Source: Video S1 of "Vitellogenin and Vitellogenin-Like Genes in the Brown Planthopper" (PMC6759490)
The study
The authors examine one vitellogenin gene (NlVg) and two vitellogenin-like genes (NlVg-like1, NlVg-like2) in the rice pest Nilaparvata lugens. They inject double-stranded RNA to knock down each gene and follow reproduction, embryos and nymphs; dsRNA for GFP is the control.

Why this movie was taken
It records the hatching process of offspring in the dsNlVg-like1 group. The mothers were short-winged females injected with about 50 ng dsRNA soon after emergence, then mated with wild-type males; the offspring were not themselves injected. Most first-instar nymphs are said to hatch 214–218 h after egg formation. It is a single-panel view with no fluorescent marker described. A red scale bar is present in at least the last frame, but its value is not legible. No clock is visible; frame interval, real duration and the microscope used for the movie are not stated, and many frames are repeats. It is not stated whether a control animal is also shown.

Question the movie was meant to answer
How does hatching proceed in offspring of females treated with dsNlVg-like1?

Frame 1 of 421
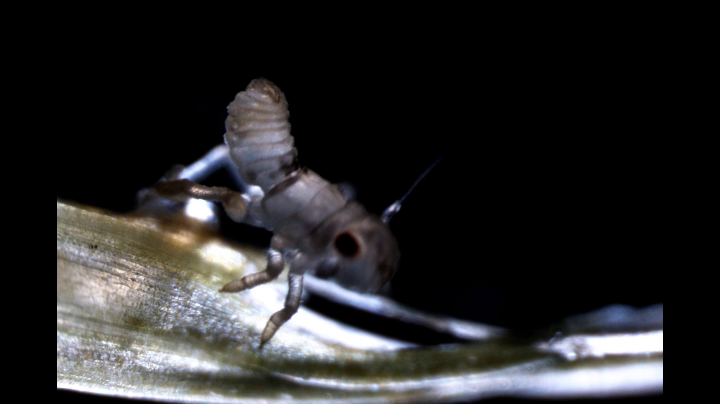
A first-instar brown planthopper nymph is at or just past the end of hatching on a piece of rice tissue. In this species the female inserts her eggs into the plant, and each embryo feeds on yolk built largely from vitellogenin, which the mother makes mainly in her fat body and her oocytes take up. At hatching, planthoppers generally push out through the egg cap by swelling and peristalsis, shed a thin embryonic cuticle, then pull their appendages free. This nymph was never injected: its mother received dsNlVg-like1, so any defect would reflect what she failed to supply to the egg or a knockdown carried into the embryo. The test is whether such an embryo can finish emerging.

Much of that work is already done. The head, thorax and segmented abdomen are outside the plant, at least one antenna is extended, and the forward legs are unfolded and reach the surface. The pigmented eye and jointed limbs argue against gross failure of patterning. The pale body probably reflects new, still untanned cuticle. The abdomen is lifted steeply while the hind legs stretch back toward a raised spot on the plant, possibly the exit site; whether they are standing there or still held by the shell or shed cuticle is unresolved.

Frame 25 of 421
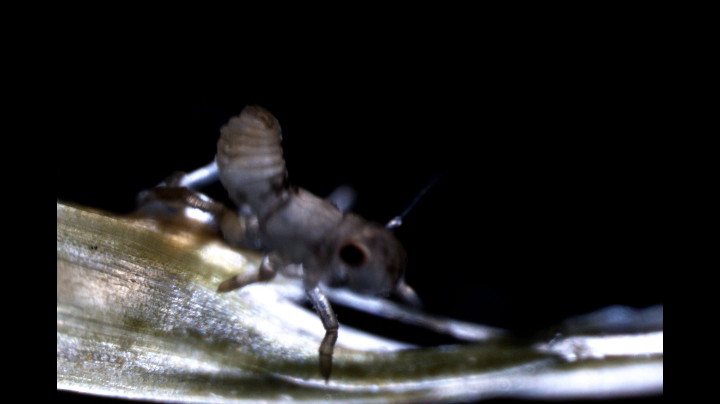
The nymph takes a true step with its near foreleg, rearing up briefly to do it. A limb, probably the far foreleg, first reaches out ahead of the head. Head and thorax then heave up until the thorax is nearly level, while the abdomen stays steep, and the near foreleg swings through as a blur. As the trunk drops again, that foot is planted about a quarter of a body length farther forward, while the middle leg behind it keeps its foothold. Unloading a leg before swinging it takes working motor circuits, leg muscles and joints, and a cuticle already stiff enough to act as a lever. At least in this offspring of a dsNlVg-like1 mother, the forelegs are free and functional.

The body ends a little lower but hardly farther forward, because the trunk has yet to follow the foot. The hind feet stay at the same raised spot. The nymph may be bracing there, or the tips may still be caught in shell or embryonic cuticle. Hind-leg release is the step to watch, and a pause here would not by itself indicate a knockdown defect.

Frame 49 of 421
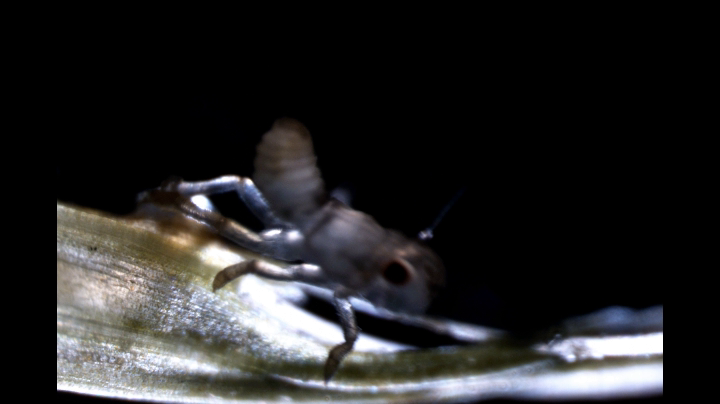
The nymph now shifts its body forward over planted feet. The near foreleg and middle leg keep their footholds while the thorax and head move ahead and down, so the middle leg straightens behind its base and the foreleg ends more bent beneath the body. The advance builds from one pose to the next, carrying the head forward by nearly a fifth of a body length, rather than coming as one jerk. The fixed feet suggest that thoracic and leg muscles are working against a firm grip, with the foreleg probably pulling and the middle leg pushing. The abdomen rides forward, still raised.

Both hind legs lengthen as their joints open, and more of each leg comes into view, but their tips remain at the raised spot. The nymph could be extending them to push off, or the body could be drawing them straight because the tips are still caught. The advance shows that this dsNlVg-like1 offspring can generate useful force; it does not yet show that emergence is complete.

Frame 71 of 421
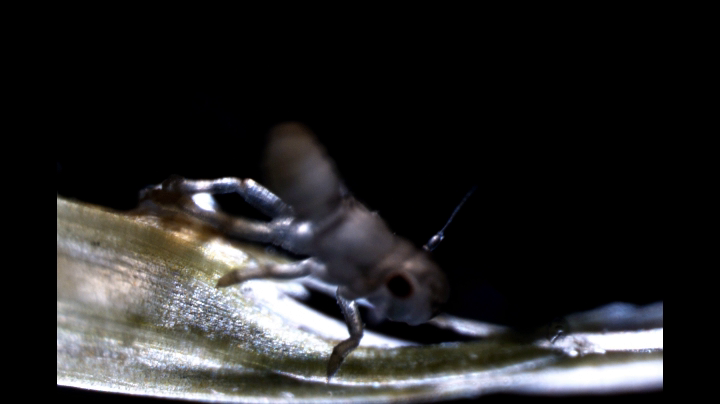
The nymph tips farther head-down over its planted feet, and the middle leg nears the limit of its reach. The head drops closer to the plant with little forward gain, while the thorax and abdomen tilt with it. The foreleg and middle-leg tips hold their places. The middle leg's arched joint flattens late in the interval until the limb is almost straight, probably through some mix of active extension and being drawn out as its base moves. Either way, the nymph will have to lift that foot to go much farther.

Both hind-leg tips remain at the raised spot while their bases shift slightly forward. That spot is now sharper, and beside the far hind leg's end there is a glassy, rounded outline over a dark mass. It could be empty shell or shed embryonic cuticle, or the foot itself, so it makes tethering a real possibility without proving it; firm bracing would look the same. The abdomen's segments blur as focus shifts toward the far hind leg, so abdominal pumping cannot be judged. This dsNlVg-like1 offspring keeps its posture and grip, but hind-leg release has not been shown.

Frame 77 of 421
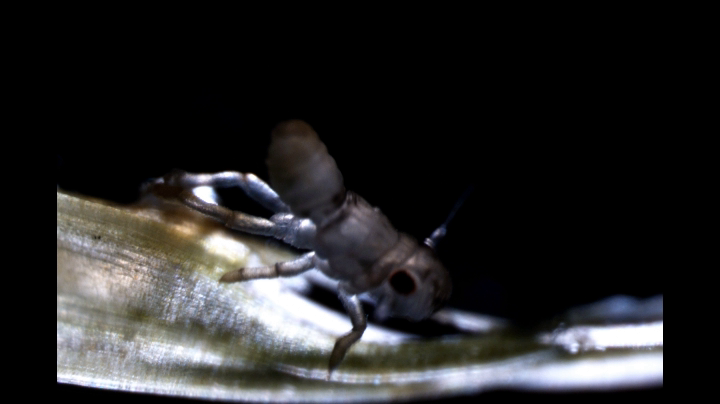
The nymph is holding its braced, head-down stance. Body and footholds shift by only about as much as the plant itself, and the sharper outlines come from refocusing, so no new step or advance is shown. Holding a steep posture like this probably takes sustained tension in the leg muscles.

The clearer view adds anatomy. The abdomen has regular segments with a smoothly scalloped margin and no obvious collapse, so its earlier blur was indeed focus, though one posture cannot reveal pumping. The near middle leg has distinct joints and a dark tip, and a bend remains close to the body, so my earlier "almost straight" overstated its extension. The hind leg has a stout base; in other planthoppers this region transmits force from the large thoracic jumping muscles.

Limb and body segmentation therefore look intact in this dsNlVg-like1 offspring. Both hind tips still converge at the raised spot, leaving bracing versus tethering unresolved.

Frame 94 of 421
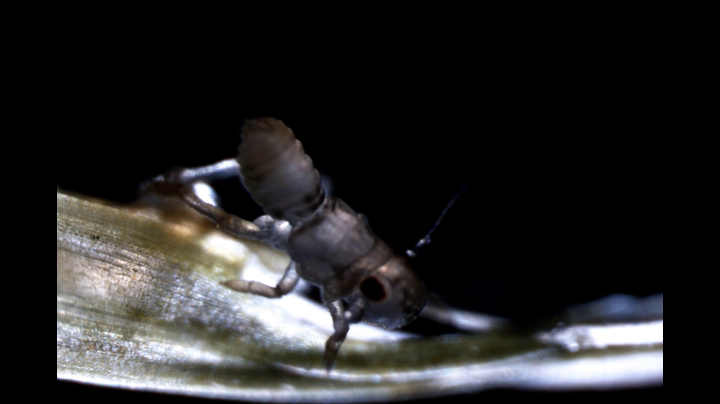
The nymph gives back some of its forward progress, rocking rearward over feet that stay planted. It holds nearly still at first, then head, thorax and abdomen shift together toward the hind feet, quickly enough to blur the body before it settles. The middle leg's foot keeps its place while its joint folds into a clear bend, and the foreleg tip also holds as its upper part swings back. Instead of lifting the stretched middle foot, as I had expected, the nymph eases the stretch by retreating.

Leg flexors probably drew the body back, perhaps helped by elastic recoil of stretched joints and cuticle or by relaxation of the muscles that pushed it forward. The near hind leg's base moves closer to its unmoving tip, so that limb is being folded or unloaded. A pull-and-relax cycle could help work trapped tips loose, but a free nymph shifting its weight would look similar. The reversal shows flexible, controllable joints in this dsNlVg-like1 offspring, not hind-leg release.

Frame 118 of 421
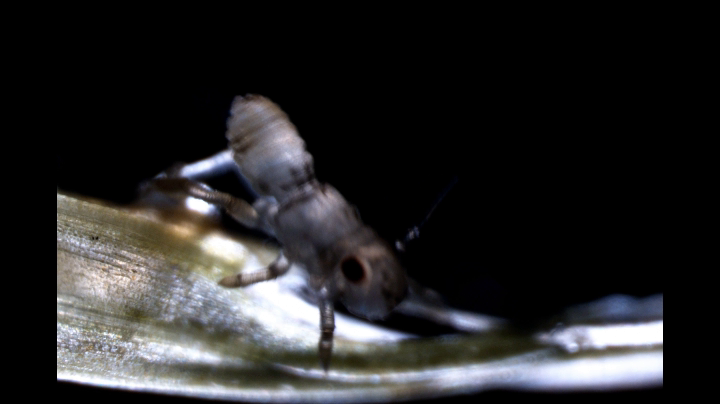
The nymph continues its retreat, but now also pushes its body up off the plant. After a near-still pause, head, thorax and abdomen rise and move rearward together in a quick late movement that blurs the trunk. The near foreleg straightens to almost vertical over its fixed tip, while the middle leg's outer part pivots upward around its foothold. Leg extensors are probably pressing the body away from the plant, whereas the previous backward shift mainly folded the middle leg. The abdomen keeps about the same length, so nothing points to a swelling or pumping stroke here.

The near hind leg's base rises and approaches its tip, yet both hind tips stay at the raised spot. Lifting could change the direction of pull on tips caught in shell or embryonic cuticle; a free nymph adjusting its stance could look the same. This dsNlVg-like1 offspring can support and reposition its trunk on its legs, but it still has not been seen to release or step with a hind leg.

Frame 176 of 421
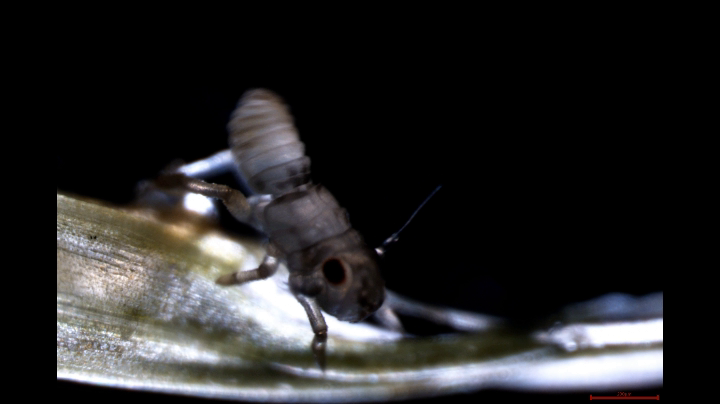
The nymph finishes its rearward rise, eases a little forward again, then holds this raised stance for much of the interval before rocking back once more. In this last move, head and thorax swing toward the hind feet while the abdomen becomes more upright. The near foreleg leans back over its fixed tip and bends, and the middle leg folds more sharply at its joint, so flexion probably now outweighs the earlier upward push. The far foreleg, or what looks like it, comes into view beneath the head before the rock and may have been repositioned.

The near hind leg also bends more as its base nears the unmoving tip. That limb is therefore slack rather than stretched, which argues against a continuous pull but leaves a trapped tip possible.

A rounded swelling beneath the eye is probably the near antenna's enlarged second segment, which in planthoppers carries sense organs. The abdomen looks paler than the head and thorax here, but it was as dark as the thorax when tilted the other way, so lighting rather than tanning probably sets much of that contrast. This dsNlVg-like1 offspring remains coordinated, with hind-leg release still unshown.

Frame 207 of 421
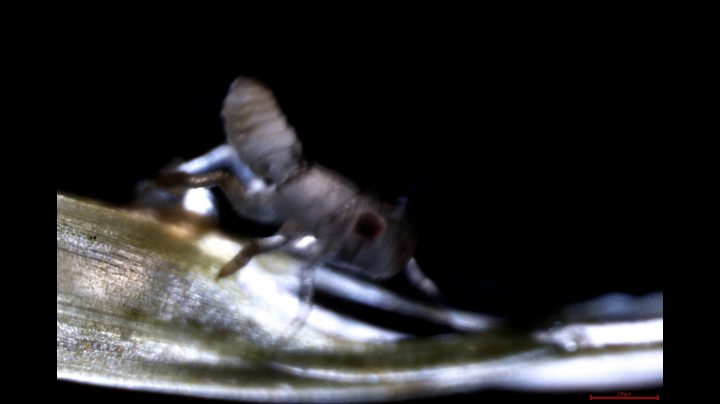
The nymph reverses its rearward rock and rears up, swinging its head forward and away from the plant and then letting go with the near foreleg. The head rises early while that foreleg's tip holds, so leg extension probably helps lift the front. After a slower stretch, the body jerks higher and the foreleg becomes a faint streak, its old foothold empty. The far foreleg hangs out ahead of the head, possibly airborne too.

The thorax swings toward level while the abdomen stays steep, putting a sharper bend between them. Dorsal trunk muscles are probably flexing the body there, helped by soft membranes between segments.

The middle foot and both hind tips keep their places and must now carry more of the load. Strong claw or pad grip would allow this, but so would hind tips still caught in shell or embryonic cuticle. This dsNlVg-like1 offspring can free a foreleg and support its raised trunk; hind-leg release remains unshown.

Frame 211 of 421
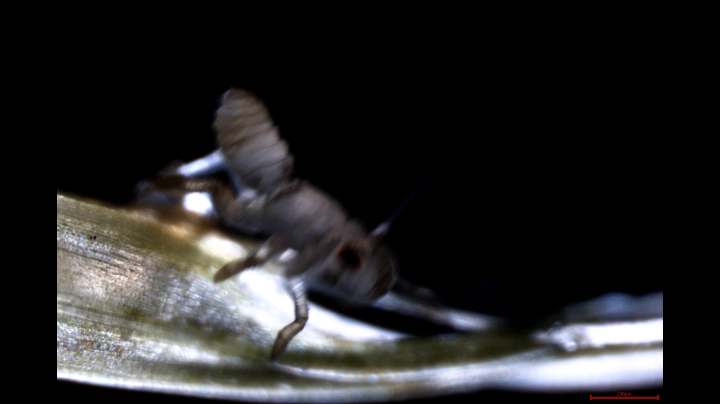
The nymph ends its brief rear-up by dropping its front end back toward the plant and setting the near foreleg down well behind its old foothold. Within these few frames the head swings down and rearward and the thorax pitches head-down, while the abdomen keeps nearly the same steep angle, so the bend between them eases. Gravity and relaxing trunk muscles could account for much of this drop. The foreleg, a streak before, is now sharp and bent, with its dark tip planted about a fifth of a body length farther back. The lift therefore served a backward step, which gives up most of the reach gained when this foot first stepped forward and brings support back under the retreating trunk.

The middle leg's outer part tilts flatter around its fixed foot as the body sinks, so that leg probably yields to absorb the load. Both hind tips remain at the raised spot. This dsNlVg-like1 offspring recovers its stance in a controlled way, but retreat leaves both explanations open: tethered hind tips, or a free nymph exploring from a firm perch.

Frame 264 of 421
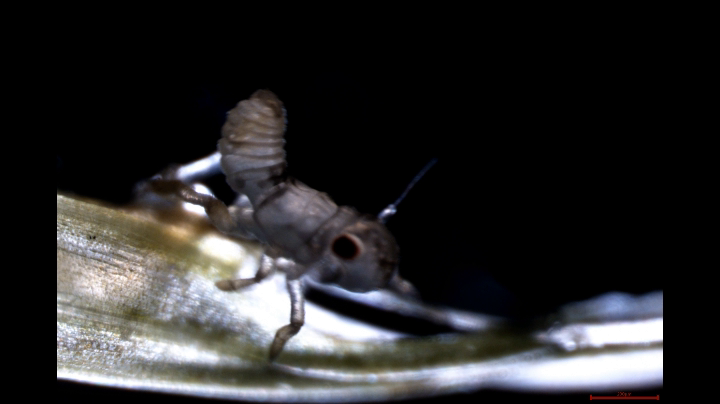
The nymph goes through another rearward rock and recovery, and this time arches its abdomen farther over its back. Head and thorax ease toward the hind feet, then return forward and settle slightly higher. The near foreleg straightens somewhat over its fixed tip, so leg extension probably supplies the small rise. The abdomen swings from a backward tilt to nearly upright while the thorax keeps a similar slope. Dorsal muscles at the abdomen's base are probably contracting, as the folds gathering there suggest.

The middle leg arches during the rock, its outer part hooking downward and its foot apparently shifting backward before returning. That suggests a brief regrip or slide rather than a step. The near hind leg bends more steeply, then flattens again, with both hind tips at the raised spot throughout.

Such rocking and arching could work trapped tips loose, but it equally suits free postural adjustment. This dsNlVg-like1 offspring keeps varied trunk and leg control without yet releasing a hind foot.

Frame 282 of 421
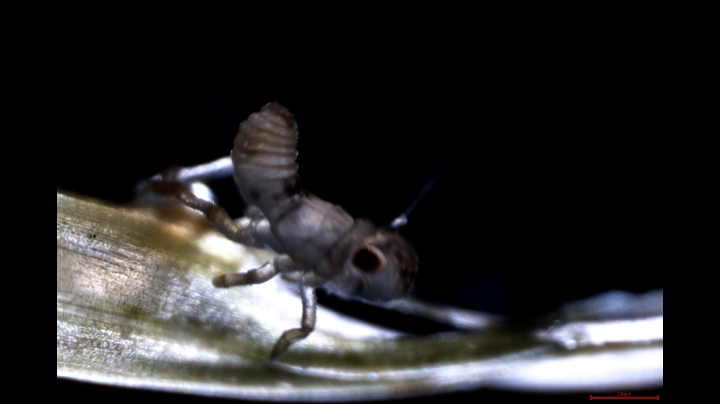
The nymph turns its rocking back into a forward lunge, driving its whole trunk ahead and then down toward the plant. It creeps at first, then speeds up enough to blur the body before settling. The thorax and abdomen travel together at nearly the same angles, so legs rather than trunk bending probably supply most of the motion.

The near middle leg stays bent until late, then opens almost straight. Its foot ends slightly rearward and higher, so it may have slid or unloaded near the end of its push. The foreleg bends over a fixed tip, probably pulling or taking weight.

The near hind leg also lengthens as its base is carried forward, exposing more of its stout inner segments, while both hind tips remain at the raised spot. Slack seen during the rocks is thus taken up again. This dsNlVg-like1 offspring still generates coordinated thrust, but repeated advances without a hind-foot step make tethering somewhat more plausible; a free nymph swaying from a perch is not excluded.

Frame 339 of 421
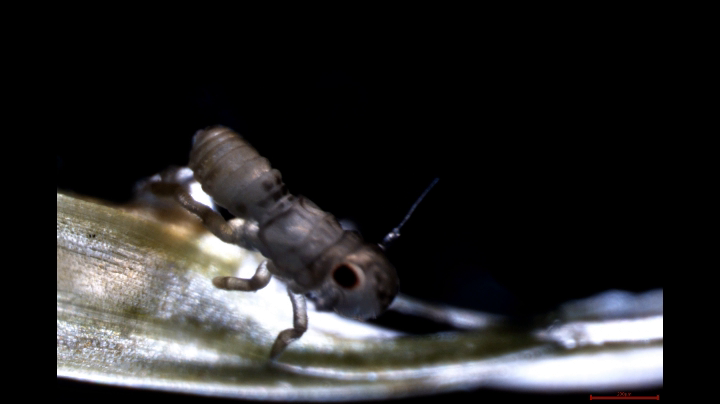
The nymph undoes its lunge and unfolds at the waist, bringing its raised abdomen back toward the line of the thorax. Head and thorax shift rearward, pause, then retreat farther by nearly a tenth of a body length. Late in the interval they edge forward again and sink. The abdomen leans back overall and drops fastest at the end. Dorsal muscles at its base are probably relaxing, perhaps with gravity or ventral muscles helping. The knobbly back edges of the front abdominal segments spread apart as the bend opens. No swelling stroke stands out, so this looks like posture rather than pumping.

The near middle leg folds sharply over a steady foot, and the foreleg rocks back and then forward over its own fixed tip, so flexion or yielding of these legs probably accompanies the retreat. The near hind leg's base eases toward the raised spot, where its far end stays. This dsNlVg-like1 offspring still controls trunk and legs, but another advance has ended in retreat without a hind-foot step; tethering and perching both remain possible.

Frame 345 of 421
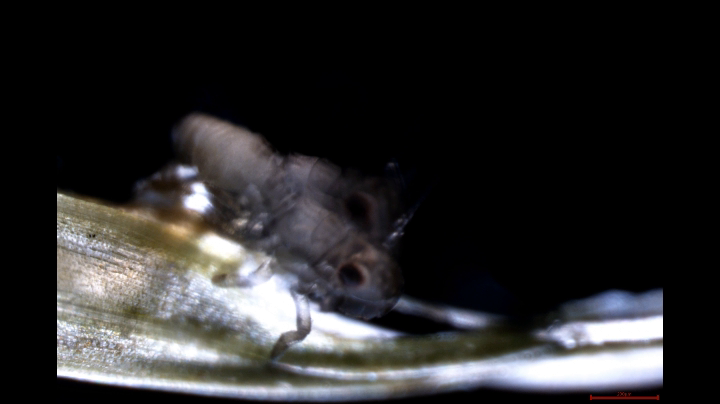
The nymph breaks its sunken stance with an abrupt heave, throwing head and thorax up off the plant. This is the fastest movement so far: the current frame superimposes a low head and thorax, near their previous place, on a raised pair. The raised pose is probably the later one, though a blended frame cannot prove the order. The abdomen lifts too and tilts closer to level, so this looks like a whole-body thrust rather than just trunk bending. Rapid leg extension is the likely driver, probably with hind-leg muscles contributing.

The near middle leg has faded at its old foothold, as expected if it lifted away during the exposure, while the near foreleg remains more distinct. The near hind leg is broken into streaks and faint joint outlines. Such a sudden heave could reflect trapped tips giving way, a hard pull against them, or a free nymph pushing off. This dsNlVg-like1 offspring can produce rapid force, but release needs a clear view of the hind tips.

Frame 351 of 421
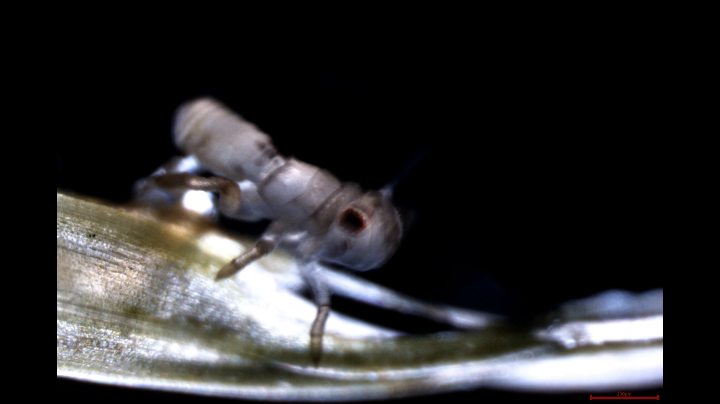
The nymph keeps the height gained in its heave and braces there, with its near foreleg replanted farther forward. The eye is now close to the upper of the two superimposed positions, only slightly lower, which supports the raised pose having come second. The foreleg is much straighter, with its tip well ahead of its old foothold, so this thrust ended in a real forward step by one leg. The middle leg is sharp again with its tip near the earlier site; it either kept its grip or quickly returned. Leg extensors probably hold the trunk clear of the plant, while abdomen and thorax lie almost in line.

The near hind leg now shows a tightly folded, dark joint, with its outer part running back toward the raised spot. A limb bent this far is not pulled taut, and its joint looks free of enclosing cuticle. Its far end still merges with that spot, however, so this dsNlVg-like1 offspring's hind-tip release remains unproven.

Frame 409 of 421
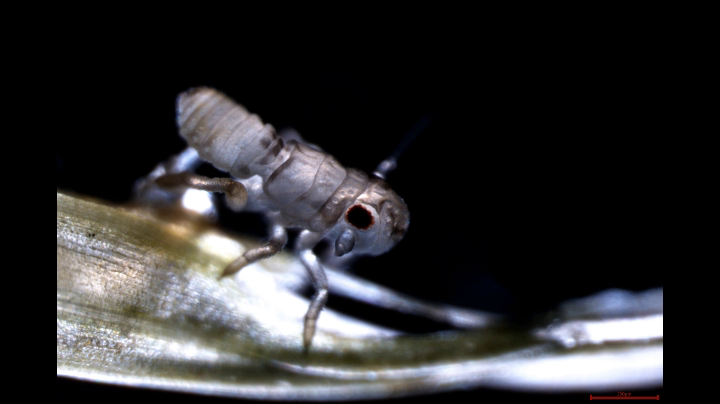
The nymph dips, pushes back up and settles into a braced stance, regripping with its forelimb on the way. Head and thorax sink first, while a blurred limb swings up behind the thorax. This is probably the far middle leg, since a pale limb still runs to the raised spot; a rounded joint then stays visible above the back. As the trunk rises, the near foreleg fades and reappears more bent, its tip slightly rearward. It therefore lifted and replanted, giving up a little of its forward step. The last phase is nearly still, with only a slight rise probably held by leg extensors.

The eye's scalloped rim, the near antenna's swollen base and the far antenna's bristle-like flagellum are now distinct, supporting my earlier antenna reading. Head, thorax and abdomen look well formed in this dsNlVg-like1 offspring. The near hind leg keeps its fold, its far end still at the raised spot, so strong coordination is shown but complete emergence is not.

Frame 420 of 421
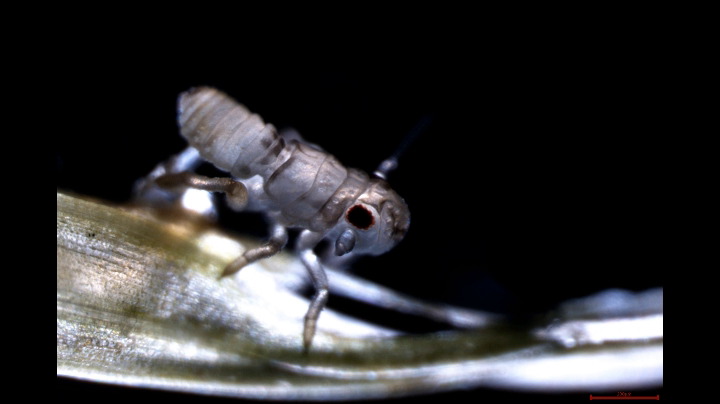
The nymph holds the stance it had just reached, with no visible step, trunk bend or abdominal stroke. Its near foreleg and middle leg keep the same joint angles and footholds, and the abdomen keeps its tilt and segment spacing. Leg muscles and grip on the plant probably sustain this posture, but many frames in this movie are repeats, so so brief a stillness cannot be read as fatigue or a failed hatch.

The near hind leg also stays folded, its far end still merging with the raised spot, so the movie all but ends without showing whether those tips were gripping or caught. What it does show is one offspring of a dsNlVg-like1 mother, well formed and already outside the plant, moving its trunk and legs with coordination and force. Shell opening came before the first frame, and a single animal without an identified control cannot show whether the knockdown slowed or impaired hatching.

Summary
A planthopper embryo grows on yolk supplied by its mother, then generally leaves the egg by swelling and peristalsis, sheds its embryonic cuticle and frees its limbs. This movie starts after most of that. At frame 1 the nymph's head, thorax, abdomen and forward legs are already outside the plant, while both hind-leg tips sit at a raised spot, possibly the exit site. The nymph then works back and forth over its footholds. It rears briefly and steps a foreleg forward by about a quarter of a body length (19–25), carries its trunk forward (to about 77), then rocks back and rises (77–176). It rears again with that foreleg lifted (207) and sets it down about a fifth of a body length farther back (211), giving up most of the step. It rocks and arches its abdomen (by 264), lunges (by 282), retreats (by 339), then heaves upward (345) and replants the foreleg forward (351). After a dip and regrip it ends braced (409–420), its head only slightly ahead of where it began. Legs probably supply most of the thrust, with trunk muscles bending the waist. No hind foot visibly steps away.

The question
The movie answers this partly. It shows late emergence or just-emerged behaviour, not hatching from the start: egg-cap opening and exit of the head and trunk precede frame 1. One offspring of a dsNlVg-like1 mother emerged at least this far with well-formed segments, eye, antennae and jointed legs (77, 409, 420), and moved with coordination and force (19–25, 207–211, 345–351). Its hind tips appear to stay at the raised spot in the clear views from 1 to 420, so complete release is not shown, and tethering cannot be told from gripping. With one animal, no identified control, no clock and only 73 distinct images among the 421 frames, the movie cannot show delay, impairment or normal hatching success.

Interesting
1. The hind tips appear to stay put through repeated advances and retreats, and a glassy, rounded outline lies beside them (54–71). It may be shell or embryonic cuticle holding them, or the nymph may be using a perch. The lack of a visible hind-foot step is clear; its cause is uncertain. Focused close-ups of the tips, continued until the animal walks away, in knockdown and dsGFP offspring would test this.

2. The abdomen bends sharply against the thorax (1, 264), then comes nearly into line (339, 420), without clear pumping. Emergence may switch from hydraulic pushing to leg- and trunk-driven work. I am confident of the bending, but not of the switch. Filming from cap opening while measuring abdominal length and leg movement would test it.

3. The outer leg segments look darker than the bases (77, 420). Early tanning there could stiffen limbs for grip and leverage. Confidence is low, because lighting differs between legs and shade changes strongly with tilt: the abdomen is darker than the thorax at 94 but paler at 176. Timed imaging under even light, with local stiffness measurements and knockdown of tanning enzymes, could test it.

